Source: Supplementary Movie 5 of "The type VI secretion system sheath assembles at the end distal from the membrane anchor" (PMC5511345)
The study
The authors treat Vibrio cholerae with ampicillin, which turns the rod-shaped cells into large round spheroplasts, and use live imaging of these to study the type VI secretion system (T6SS), a contractile machine that delivers proteins into neighbouring cells.

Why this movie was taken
It is part of testing whether the T6SS works in spheroplasts. V. cholerae spheroplasts (ampicillin 500 µg/ml, 40 min) carrying VipA-msfGFP (green, a T6SS sheath subunit) were mixed 1:1 with unlabelled, ampicillin-resistant E. coli MG1655 prey (grey) on an agarose pad with 100 µg/ml ampicillin and propidium iodide (red, stains cells whose membrane has become permeable). Merge of bright-field/phase, green and red. Five separate series play one after another, numbered 1 to 5 at top right; the min:sec clock restarts with each. One frame per 30 s, about 45 min each; field 10 x 10 µm. The description does not mention a T6SS-negative control among the five.

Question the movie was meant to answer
Does the membrane state of either cell type change during co-incubation, and if so in which cells, when and where?

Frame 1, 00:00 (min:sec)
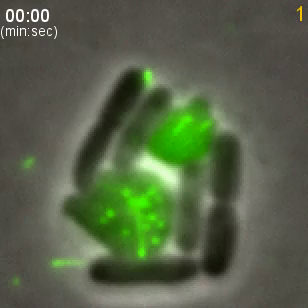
Two *V. cholerae* spheroplasts lie among several rod-shaped E. coli. Ampicillin blocks peptidoglycan cross-linking, so the *Vibrio* have lost their rod shape and swollen, while the resistant prey keep theirs. In the T6SS, a membrane-anchored baseplate nucleates an Hcp tube and spike, and VipA/VipB subunits polymerise around the tube as an extended sheath. Contraction drives tube, spike and effectors outward into a touching neighbour; ClpV then recycles the spent sheath. In *V. cholerae*, known effectors attack the peptidoglycan and membranes of prey. The experiment asks whether a cell with a compromised wall can still deliver a damaging hit, with propidium iodide reporting when either partner becomes permeable.

Both spheroplasts hold assembled sheath: the smaller has a bright diffuse VipA pool with a few short rods, the larger a dimmer pool with many foci and a long streak reaching toward the E. coli lying against it. The foci could be sheaths seen end-on or contracted ones; a single frame cannot tell, nor show firing. VipA structures outside the cells are probably sheaths released by lysed *Vibrio*. No cell shows propidium iodide signal, so none is detectably permeable yet, although two rods beside the spheroplasts are paler than the other prey, perhaps from focus or from lost cytoplasmic density.

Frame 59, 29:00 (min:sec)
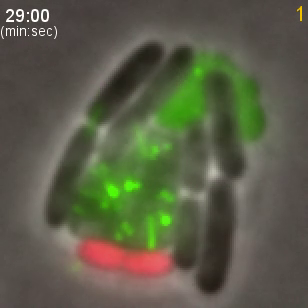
The E. coli pressed against the large spheroplast becomes permeable at 16:30, while neither *Vibrio* shows propidium iodide. This prey is unstained at 16:00 and already deeply constricted at midcell; both halves then take up dye within the same 30 seconds, the half under the VipA contact more strongly, and they keep brightening to 29:00. They probably still shared an envelope or cytoplasm, though separate hits are possible.

The T6SS was busy at this contact beforehand. A long VipA sheath ending on the prey shortens at 04:00 and is reduced to foci by 04:30, which fits contraction and disassembly. A second rod forms there from about 07:00 and looks brighter and thicker at 15:30, a minute before staining. That makes this spheroplast the likeliest attacker, but contraction takes milliseconds (PMC4632598) and is not caught, the cells shift at 15:00 to 15:30 as if recording paused, and other causes of death remain possible.

The other prey stay unstained and several elongate or divide, so the ampicillin is not killing prey generally. The two paler rods also lengthen, arguing against my earlier suggestion of lost cytoplasm.

The large spheroplast's diffuse VipA pool dims mostly in the first six minutes, and its brightest foci later barely move, so some VipA has probably left the cycle. The smaller spheroplast loses its rods by about 12:00 and squeezes a lobe around a growing E. coli, its wall too weak to resist.

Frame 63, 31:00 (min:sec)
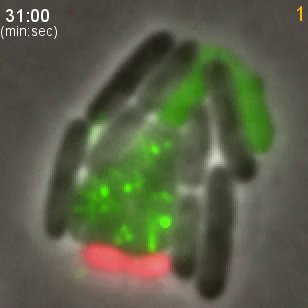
The large spheroplast is still turning over some sheath. Of two bright VipA foci near its middle, one dims by 29:30 and is gone by 30:00, a pace that fits ClpV dismantling a contracted sheath, which in rod-shaped *V. cholerae* takes tens of seconds (PMC4632598), although drift out of focus is possible. By 31:00 a focus lies slightly to one side of that site: perhaps reassembly, but focus also shifts in this frame. The rod at the stained prey stays put. It has stood there far longer than a normal firing cycle, so it has probably stalled, whether extended or contracted.

No further cell becomes permeable; the propidium iodide signal remains confined to the same E. coli pair.

Between 30:30 and 31:00 two end-to-end E. coli slip past each other, one paler rod now looks divided, and the smaller spheroplast's inner lobe narrows as its outer one lengthens. The whole field changes at once, as it did at 15:00 to 15:30, so a pause in recording is the likelier reason for the abruptness. Growing prey are probably squeezing soft *Vibrio* cytoplasm between the lobes, but at the slower pace seen before.

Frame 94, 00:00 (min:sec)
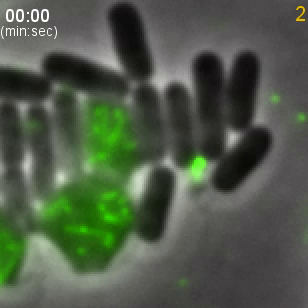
By the end of series 1, propidium iodide still marks only the original E. coli pair, and both spheroplasts exclude it to 46:00. Neighbouring prey finish dividing, including cells along both flanks of the large spheroplast, so contact with it is not uniformly lethal. The large spheroplast still remodels some VipA: thin oblique streaks, probably extended sheaths, become clear by 39:00, while several bright foci hold their positions. The rod ending at the stained prey also persists, dimming, so it is a poor candidate for the damaging shot; the earlier sheath that collapsed at this contact before staining is a better one.

Series 2 begins with different cells. Two spheroplasts and part of a third touch E. coli, all without detectable propidium iodide. The lower spheroplast holds rods and a ring of VipA structures, perhaps sheaths around an internal membrane compartment. The compact VipA mass outside is probably debris from lysed *Vibrio*. Before any staining, these cells already contain assembled sheath, giving an independent test of whether prey become permeable.

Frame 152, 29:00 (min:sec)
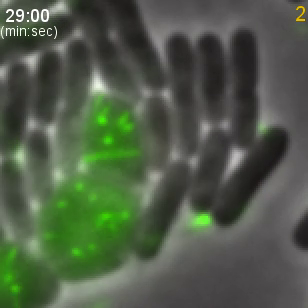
Both spheroplasts keep remodelling their T6SS, and one E. coli may just be starting to leak. In the lower *Vibrio*, the VipA ring disperses by 05:00, so I would drop my idea of a membrane compartment; long streaks appear by 09:30, then fewer foci remain in a diffuse pool, consistent with sheaths being disassembled into subunits. Pale pockets that open along its margin by 05:00 disappear as the angular cell fills and rounds, probably cytoplasm re-expanding inside a loose envelope.

The upper *Vibrio* builds sheath repeatedly against one E. coli. A faint line reaches this prey until 21:00, leaves only a short segment at the contact by 23:00, returns by 25:00, is again a short prey-side segment at 26:00, and spans the cell from 27:00. Sheaths contract to about half their length (PMC4632598) toward the anchored baseplate, so these short segments fit shots at this prey, although incomplete or out-of-focus sheaths could look similar at this signal. The prey has hardly lengthened while its neighbours grow or divide. At 29:00 its propidium iodide signal is at the edge of detection, so leakage needs confirmation. Neither spheroplast detectably stains.

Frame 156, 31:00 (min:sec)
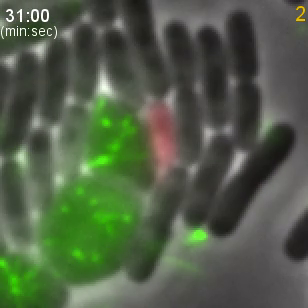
The E. coli beside the upper *Vibrio* has now clearly become permeable: its propidium iodide signal edges above that of neighbouring prey from 29:30 to 30:30 and is unmistakable along the whole rod at 31:00, confirming the earlier suspicion. The dye has probably reached its DNA through a breached envelope. Neither spheroplast nor any other prey detectably stains.

The spanning VipA sheath persists to 30:30 but is gone by 31:00. The short, bright rod left at the end away from the dying prey was already there around 15:00, long before this sheath, so it says nothing about which way the sheath fired. The leak began while this sheath was still extended; the shorter-lived sheaths seen at the same contact between 21:00 and 26:00 are better candidates for the damaging shot, though none is caught contracting.

Several prey divide or shift between 30:30 and 31:00, the same clock step as series 1's jump. A shared recording gap is likely, so the apparent speed of staining and sheath loss across it is unreliable.

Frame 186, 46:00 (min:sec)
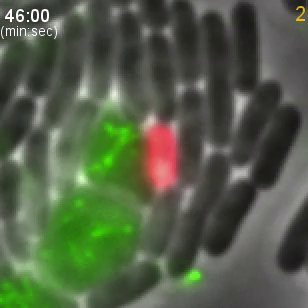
The damaged E. coli keeps leaking: its propidium iodide signal climbs at a nearly steady rate for about ten minutes, more than doubling between 31:00 and 40:30, then levels off. Dye is probably still entering and binding nucleic acid as the envelope stays permeable, while the peptidoglycan holds its rod shape. It does not divide, whereas the rod at its lower pole splits by 38:30 despite flanking the lower spheroplast.

Neither *Vibrio* detectably stains; the reddish rim beside the bright prey is probably optical spill. The upper spheroplast loses its bright rod and rearranges its foci into a branched array by 43:30. The lower one forms transient thin streaks, then holds fewer, dimmer foci. The prey on the upper spheroplast's other side stays unstained. The extracellular VipA mass persists while intracellular structures change, as expected without ClpV and ATP.

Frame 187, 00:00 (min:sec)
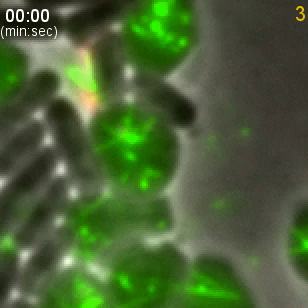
Series 3 starts with new cells and more *Vibrio* per prey, and something is already permeable at time zero. Wedged between E. coli and the central spheroplast, a shrunken, angular body carries a dense VipA mass with propidium iodide at both ends. It is probably a *Vibrio* that lysed from wall failure, leaving DNA and sheath behind; a dead E. coli with *Vibrio* debris stuck to it is also possible. Since it died before recording began, it says nothing about when or why membranes fail during co-incubation. Scattered VipA specks in the open space fit sheaths spilled by lysis.

The intact spheroplasts and the other prey exclude the dye. The central *Vibrio* holds thin VipA streaks radiating from a bright hub, one reaching toward the flanking E. coli; these are probably extended sheaths overlapping contracted or clustered ones. A lower neighbour holds long streaks too, so swollen cells have again assembled sheath, though firing cannot be judged yet.

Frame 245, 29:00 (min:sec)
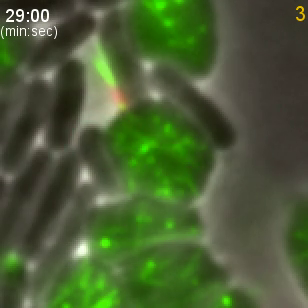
The T6SS is clearly cycling in these spheroplasts, no cell fully in view has newly become permeable, but a cell at or beyond the field's edge has burst. At 15:30 a propidium iodide haze fills the open space beside the lower-right *Vibrio*, absent at 15:00, and it fades over about ten minutes, most simply DNA spilling out and dispersing. The bordering spheroplasts exclude the dye, and the lower-right one draws back toward that side as it fades. The field also jumps at this step, so the burst's speed is unknown.

The central *Vibrio* replaces its radiating VipA streaks with long ones crossing the cell by 05:00, then with short bright clubs by 09:30, and ends with many small scattered foci. That sequence fits assembly, contraction and ClpV recycling, though firing itself is not resolved. It also widens by about a fifth while excluding propidium iodide, so its membrane is still a barrier.

The E. coli along its flank, toward which a sheath pointed, divides by 19:30, and the prey wedged between the two upper spheroplasts lengthens. Contact with sheath-building cells has therefore not visibly permeabilised them, perhaps because shots miss, are too few or are survived.

The upper *Vibrio* forms a pale marginal pocket by 05:00 that refills by 19:30, probably cytoplasm retracting from a loose envelope and returning. The dead body narrows and loses its upper dye signal, while its VipA mass persists without recycling.

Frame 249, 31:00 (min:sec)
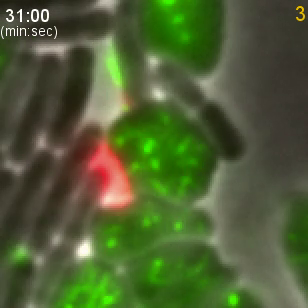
An unlabelled E. coli against the central *Vibrio* has burst, far faster than the slow leak in series 2. It is intact at 29:00; by 29:30 propidium iodide appears at the pole nearest that spheroplast, and by 30:30 it fills the cell's space as its dark cytoplasm turns pale. Simultaneous dye entry and loss of density suggest lysis, with dye binding exposed nucleic acid. A wall-degrading T6SS effector could do this, but I see no sheath contraction aimed there beforehand, so the cause is unproven.

This is probably a daughter of the flank prey that divided, so I judged its contact harmless too early. The central *Vibrio* still excludes dye and keeps discrete sheath foci.

By 31:00 the corpse is a narrow wedge, and a neighbouring rod occupies part of its space, presumably because it lost turgor. Prey on the spheroplast's opposite side appears divided. This clock step jumps again, so only the earlier staining speed is reliable.

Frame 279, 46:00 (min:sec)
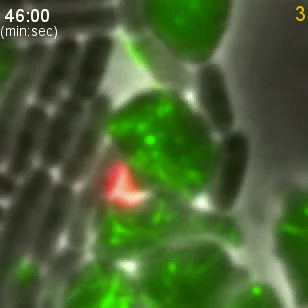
The burst E. coli is collapsing, while the central *Vibrio* goes on remodelling its T6SS without becoming permeable. The corpse's upper end retracts mostly between 33:30 and 36:00, leaving a compact wedge still bright with propidium iodide, and living prey border the space it gave up. Series 2's dead prey kept its rod shape; this one does not, which strengthens the case for a broken wall. Ampicillin or another cause is still possible, since no shot was seen.

In the central *Vibrio*, a VipA cluster brightens until 36:00, then shrinks to one lasting focus, perhaps sheath awaiting recycling. Meanwhile streaks appear near its upper margin by 38:30 and toward the flanking prey by 41:00, so assembly probably continues. That prey stays unstained.

The two E. coli on the opposite side are now clearly separate. They swing around the spheroplast between 43:30 and 46:00, and the paler one darkens, so its paleness was probably tilt or focus, not damage.

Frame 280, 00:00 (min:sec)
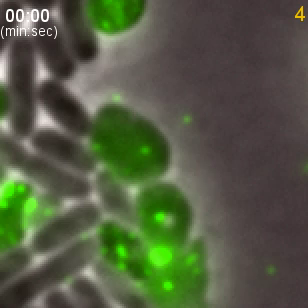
Series 4 starts a fresh test with every cell still excluding propidium iodide: the faint reddish cast lies evenly over the empty agarose, so it is background rather than staining. Any later permeabilisation can therefore be timed, unlike series 3's corpse.

The *Vibrio* differ in how much VipA they have polymerised. The largest spheroplast, touching several E. coli along one flank, keeps most of its VipA as a diffuse pool with only a couple of foci, one at the prey-facing margin; it has subunits to spare but few assembled sheaths. The rounder cell below has one focus beside a pale spot, possibly a vacuole or membrane infolding. Others carry large, intense VipA masses, perhaps clustered contracted sheaths or aggregates in failing cells; dynamics should distinguish these. Specks outside are probably sheath from lysed *Vibrio*.

The small, pale rod wedged between spheroplasts is unstained, so its paleness alone does not indicate damage.

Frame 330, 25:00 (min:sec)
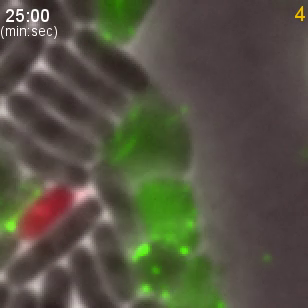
One E. coli has slowly become permeable, this time with a timed onset: it excludes propidium iodide to 08:30, first takes it up between 09:00 and 10:00, and brightens steadily to 25:00. It stops elongating yet stays rod-shaped while surrounding prey grow and divide, resembling series 2's leak more than series 3's burst. A *Vibrio* touching its flank loses most of its bright VipA mass before staining appears, and by 08:00 two bright foci sit directly against the prey where loose streaks lay before. These could be contracted sheaths, and they appear about a minute before the dye, making this *Vibrio* the likeliest attacker; but no shot is resolved and part of it lies outside the field.

The largest spheroplast converts its diffuse VipA into several long parallel sheaths by 04:00, then repeatedly rearranges them, with streaks still near the prey-facing side at 25:00. Growing prey probably squeeze its soft body upward into a lobe by 12:30. The round cell's focus and the intense mass below it also disperse, weakening my aggregate idea. No *Vibrio* detectably stains, and the small pale rod lengthens unstained.

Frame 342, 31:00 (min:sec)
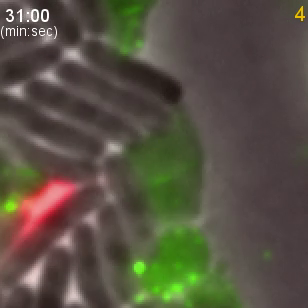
The slow leak has ended in lysis: the stained E. coli still has its dark, rounded rod form at 26:00, but by 26:30 its cytoplasm is pale, and propidium iodide then blazes as the corpse fills the angular gap between its neighbours. It narrows by 31:00 as living cells press in. So my contrast with series 3's burst was too sharp; here membrane leakage preceded probable wall failure by about 17 minutes, with no triggering shot resolved.

A *Vibrio* seems to have lysed too, the first well inside the field to do so. The dark round spheroplast is intact at 25:00 and gone at 25:30, leaving a diffuse propidium iodide haze that fades over a few minutes, probably DNA spilling out and dispersing. Ampicillin-weakened wall is the likeliest cause. Its bright VipA mass rounds into a stable spot, presumably spent sheath without ClpV recycling.

The VipA-rich neighbour slumps into the vacated space and the largest spheroplast extends after it. Both retain VipA; the largest replaces its prey-side sheaths with a short streak lower down.

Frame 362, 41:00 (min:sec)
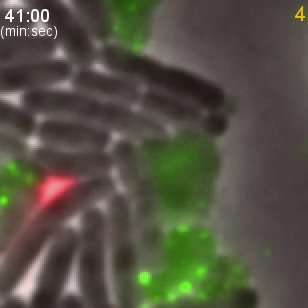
No further cell becomes permeable, and the spheroplasts keep remodelling their T6SS beside the corpse. The lysed E. coli retracts steadily from its lower end into a compact wedge that keeps its propidium iodide, probably on retained DNA, while living prey take over the space.

The *Vibrio* touching that corpse, my likeliest attacker, is still active: a VipA streak lengthens toward the corpse by 39:30, then gives way to separate foci by 41:00. That fits assembly followed by contraction or breakdown, but comes far too late to explain this death.

The largest spheroplast replaces short streaks with an oblique rod by 36:00, then a long sheath in a different direction, leaving mostly diffuse VipA. Between 36:00 and 37:30, dividing prey swing into its upper lobe; a faint VipA remnant beyond their poles may be a pinched-off piece. Even so deformed, it excludes dye.

The lysed *Vibrio*'s bright spot persists, as expected of sheath without recycling.

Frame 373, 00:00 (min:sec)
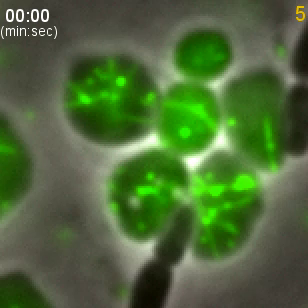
Two end-to-end E. coli beside the largest spheroplast's upper lobe burst late in series 4. Both are dark and unstained at 41:00; by 41:30 their cytoplasm is gone, a small dark body at the outer end has vanished, and a propidium iodide haze, probably spilled DNA, spreads past the spheroplast. The inner cell's stain builds until about 45:00 while the outer corpse narrows and dims. Loss within one 30-second step suggests an unfinished septum or separate hits. Unlike the previous lysis, no leak is detected first. In the minutes before, the spheroplast's VipA sheath at the corner nearest these prey brightens at 39:00, a differently aimed one appears at 40:00, and the remaining faint oblique sheath vanishes in the same step as the burst. This fits firing, but no contraction is resolved and ampicillin could contribute. This *Vibrio* stays unstained and starts another faint sheath by 45:00.

Series 5 begins with every cell excluding the dye. Crowded *Vibrio* touch mostly each other, which also tests sibling damage; self-immunity is known in this species (PMC3857813). Several hold long VipA streaks, and a short E. coli is wedged between two of them.

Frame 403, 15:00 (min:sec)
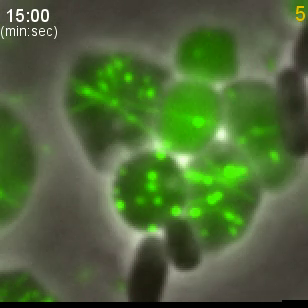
The spheroplasts keep cycling their T6SS against one another and against prey, yet no cell becomes permeable to propidium iodide. The central *Vibrio* shows the sequence best: its long arched VipA sheath gives way to clustered foci by 07:30, then to one focus in a diffuse pool by 10:00, and a thin streak returns by 15:00. That fits contraction, ClpV recycling and reassembly, though contraction falls between samples. Contact with active siblings does no visible membrane damage, consistent with immunity.

The lower two differ. One has sheaths radiating from a dense hub that breaks into separate clumps by 12:30. The other rounds up, loses its pale spots and dims its VipA pool while discrete foci accumulate, a central pair persisting from 05:00. Recycling there has probably slowed, but its membrane still holds.

The upper-left *Vibrio* deforms into a lobe by 07:30, and new sheaths extend toward the central cell. The wedged E. coli swings away from its partner between 07:30 and 10:00, probably completing division, and stays unstained.

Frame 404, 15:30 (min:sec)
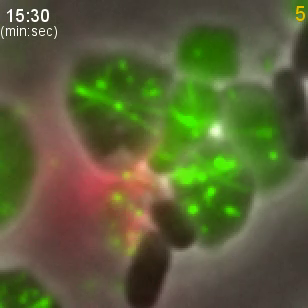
The rounded *Vibrio* at the lower left has burst, without any detectable leak beforehand. At 15:00 it excludes propidium iodide; by 15:30 its dark body is gone and stain spreads from its site into the open space beside it, most simply its DNA spilling out and binding dye. The field jumps between these two frames, as at the same clock step in every earlier series, so recording probably paused and the burst may have taken longer than 30 seconds; the haze is nevertheless fresh and still spreading. Its diffuse VipA has vanished while dimmer foci remain scattered in the debris, as expected if soluble subunits escape and assembled sheaths persist. This supports lysis as the source of the extracellular specks. Its earlier dimming pool and accumulating foci may have been signs of failing energy. Ampicillin-weakened wall is the likeliest cause; a sibling's shot is possible, but none is resolved.

Losing this support lets its neighbours move: both E. coli shift toward the gap, unstained, and the central *Vibrio* elongates into it. That cell excludes dye and now holds several VipA streaks where one bright focus dominated, probably new assembly.

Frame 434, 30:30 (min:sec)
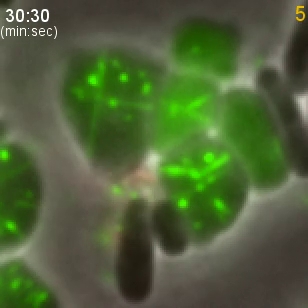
The burst *Vibrio*'s contents disperse without any other cell becoming permeable. The propidium iodide haze fades mostly by 23:00, probably as spilled DNA diffuses away, leaving a small stained remnant and a few VipA foci that persist without recycling. The surviving E. coli swings upright and extends into the vacated space, unstained, and the upper-left spheroplast rounds out. The central one's extension into the gap was brief: it had withdrawn by 18:00.

T6SS activity now differs between neighbours. The central *Vibrio* goes from a bright streak at 18:00 to two foci at 23:00, then new rods from 25:30. The right-hand one keeps foci until 28:00 but has only a diffuse pool by 30:30, fitting ClpV disassembly, although loss of focus is possible. The lower-right spheroplast holds a nearly fixed branched VipA array and foci from 23:00, suggesting slowed turnover. A similar slowdown preceded the neighbour's burst, yet this cell still excludes dye, so the slowdown alone does not mean membrane failure.

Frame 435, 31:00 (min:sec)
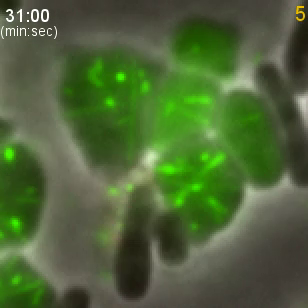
The spheroplasts are still building and dismantling T6SS sheaths, and no additional cell becomes permeable. The right-hand *Vibrio*, which held only a diffuse VipA pool at 30:30, now has a faint streak across it, probably a new sheath polymerising from recycled subunits. In the lower-right cell the two upper rods keep their places while the structures between them and the E. coli are rearranged, including an oblique rod that now ends near the short prey. Its VipA had hardly moved for ten minutes, so this change across a single step does not overturn my reading of slow turnover; time lost between frames and a focus shift could both contribute. The upper-left cell replaces its oblique streak with a long thin one along its border with the central *Vibrio*, whose own rod now lies at a different angle. These cells still exclude propidium iodide.

The burst cell's stained remnant has largely faded, probably as its DNA disperses or is displaced by the E. coli whose upper end now reaches this site. That end is paler but unstained, so tilt or focus is likelier than damage. This clock step jumped in earlier series too, so these changes may span more than 30 seconds, and individual firings cannot be inferred.

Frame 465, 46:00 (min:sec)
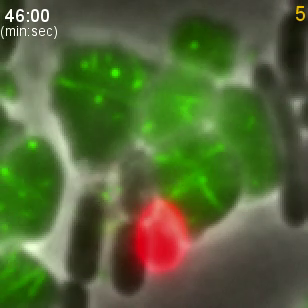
The short E. coli against the lower-right *Vibrio* has become permeable. At 31:30 its end nearest that *Vibrio*'s VipA rods tapers and pales; at 32:00 propidium iodide enters, brighter in that half, and fills the cell by 33:30. The stained body then swells into a wide teardrop until about 39:30 and holds that shape. Its wall was probably breached or weakened, most visibly on the contact side, so that the cell ballooned as the envelope failed, though glare from the dye exaggerates its size. An oblique VipA rod in that *Vibrio* ends at this contact before staining and stays there through it, making this cell the likeliest attacker, but that rod looks unfired and no shot is resolved.

No *Vibrio* detectably stains. The likely attacker's thick rods thin into dimmer streaks, and the central cell keeps rearranging its sheaths. In the upper-left cell a long sheath persists from 33:30 to 43:30 while foci barely move, suggesting slower turnover.

The paler E. coli constricts and appears divided by 46:00, supporting tilt over damage. Prey in all five series became permeable beside sheath-building spheroplasts, but without a T6SS-negative control causation remains unproven.

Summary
Ampicillin blocks peptidoglycan cross-linking, so *V. cholerae* swells into soft spheroplasts while resistant E. coli stay rod-shaped. The T6SS polymerises VipA/VipB sheath around an Hcp tube; contraction drives the tube and effectors outward, and ClpV recycles the spent sheath. In all five series the spheroplasts held VipA streaks and foci that appeared, vanished and re-formed, consistent with repeated cycling. In rod-shaped *V. cholerae* a sheath assembles in 20–30 seconds, contracts within milliseconds and is dismantled over tens of seconds (PMC4632598), so 30-second frames can skip whole cycles and no firing was resolved. Beside them, individual E. coli became permeable: a constricting pair in series 1 (16:00–16:30); one in series 2 (from about 29:30, rising steadily to 40:30); one bursting in series 3 (29:30–30:30); in series 4, one leaking from 09:00–10:00 and lysing at 26:00–26:30, then a pair bursting at 41:00–41:30; and one in series 5 (31:30–32:00, full by 33:30). Other prey grew and divided. Most spheroplasts excluded dye, but one lysed in series 4 (25:00–25:30), one in series 5 (15:00–15:30), and a haze at 15:30 in series 3 points to a cell bursting at or beyond the field's edge.

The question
The movie answers this clearly for prey and partly for the cause. E. coli touching sheath-building spheroplasts, or in the late series 4 pair lying end to end beside one, become permeable in every series, at times from about 9 to 42 minutes, against unstained starts in series 1, 2, 4 and 5. Series 3 already had one corpse at time zero. *Vibrio* rarely change: intact spheroplasts exclude propidium iodide, and their losses look like whole-cell lysis. Every series jumps at 15:00–15:30 and again at 30:30–31:00, probably pauses in recording, which blurs the series 3 and 5 *Vibrio* bursts and the steepest step of series 2's leak. In series 1, 2 and 4 sheath at the contact shortened or gave way to foci before the dye entered, which supports T6SS delivery. Cause remains unproven within this movie, because no shot is resolved, prey far from spheroplasts are few, and no T6SS-negative control is described.

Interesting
First, prey fail in at least two ways: gradual leakage with rod shape kept (series 1, 2 and early series 4) or loss of shape and cytoplasm (series 3, late series 4, and swelling in series 5). Different effectors, or different hit numbers, might damage membrane or wall first. The difference is visible; the explanation is a guess, since series 4's leak ended in lysis. Test single-effector mutants with faster imaging.

Second, contact is not uniformly lethal: many prey touching active spheroplasts divide unstained. Shots may miss, be too few, or be repaired. I am confident of survival, not of the reason. Count contractions aimed at each prey, and use reporters of effector delivery or envelope stress.

Third, when the series 5 *Vibrio* burst, its diffuse VipA vanished but foci persisted, and its pool had dimmed beforehand. Soluble subunits probably escape while assembled sheath endures without ClpV and ATP; failing energy may precede lysis. The first is fairly secure, the second speculative because another cell with nearly fixed VipA for ten minutes did not burst. Test with ATP and membrane-potential sensors, and with purified ClpV added to lysates.

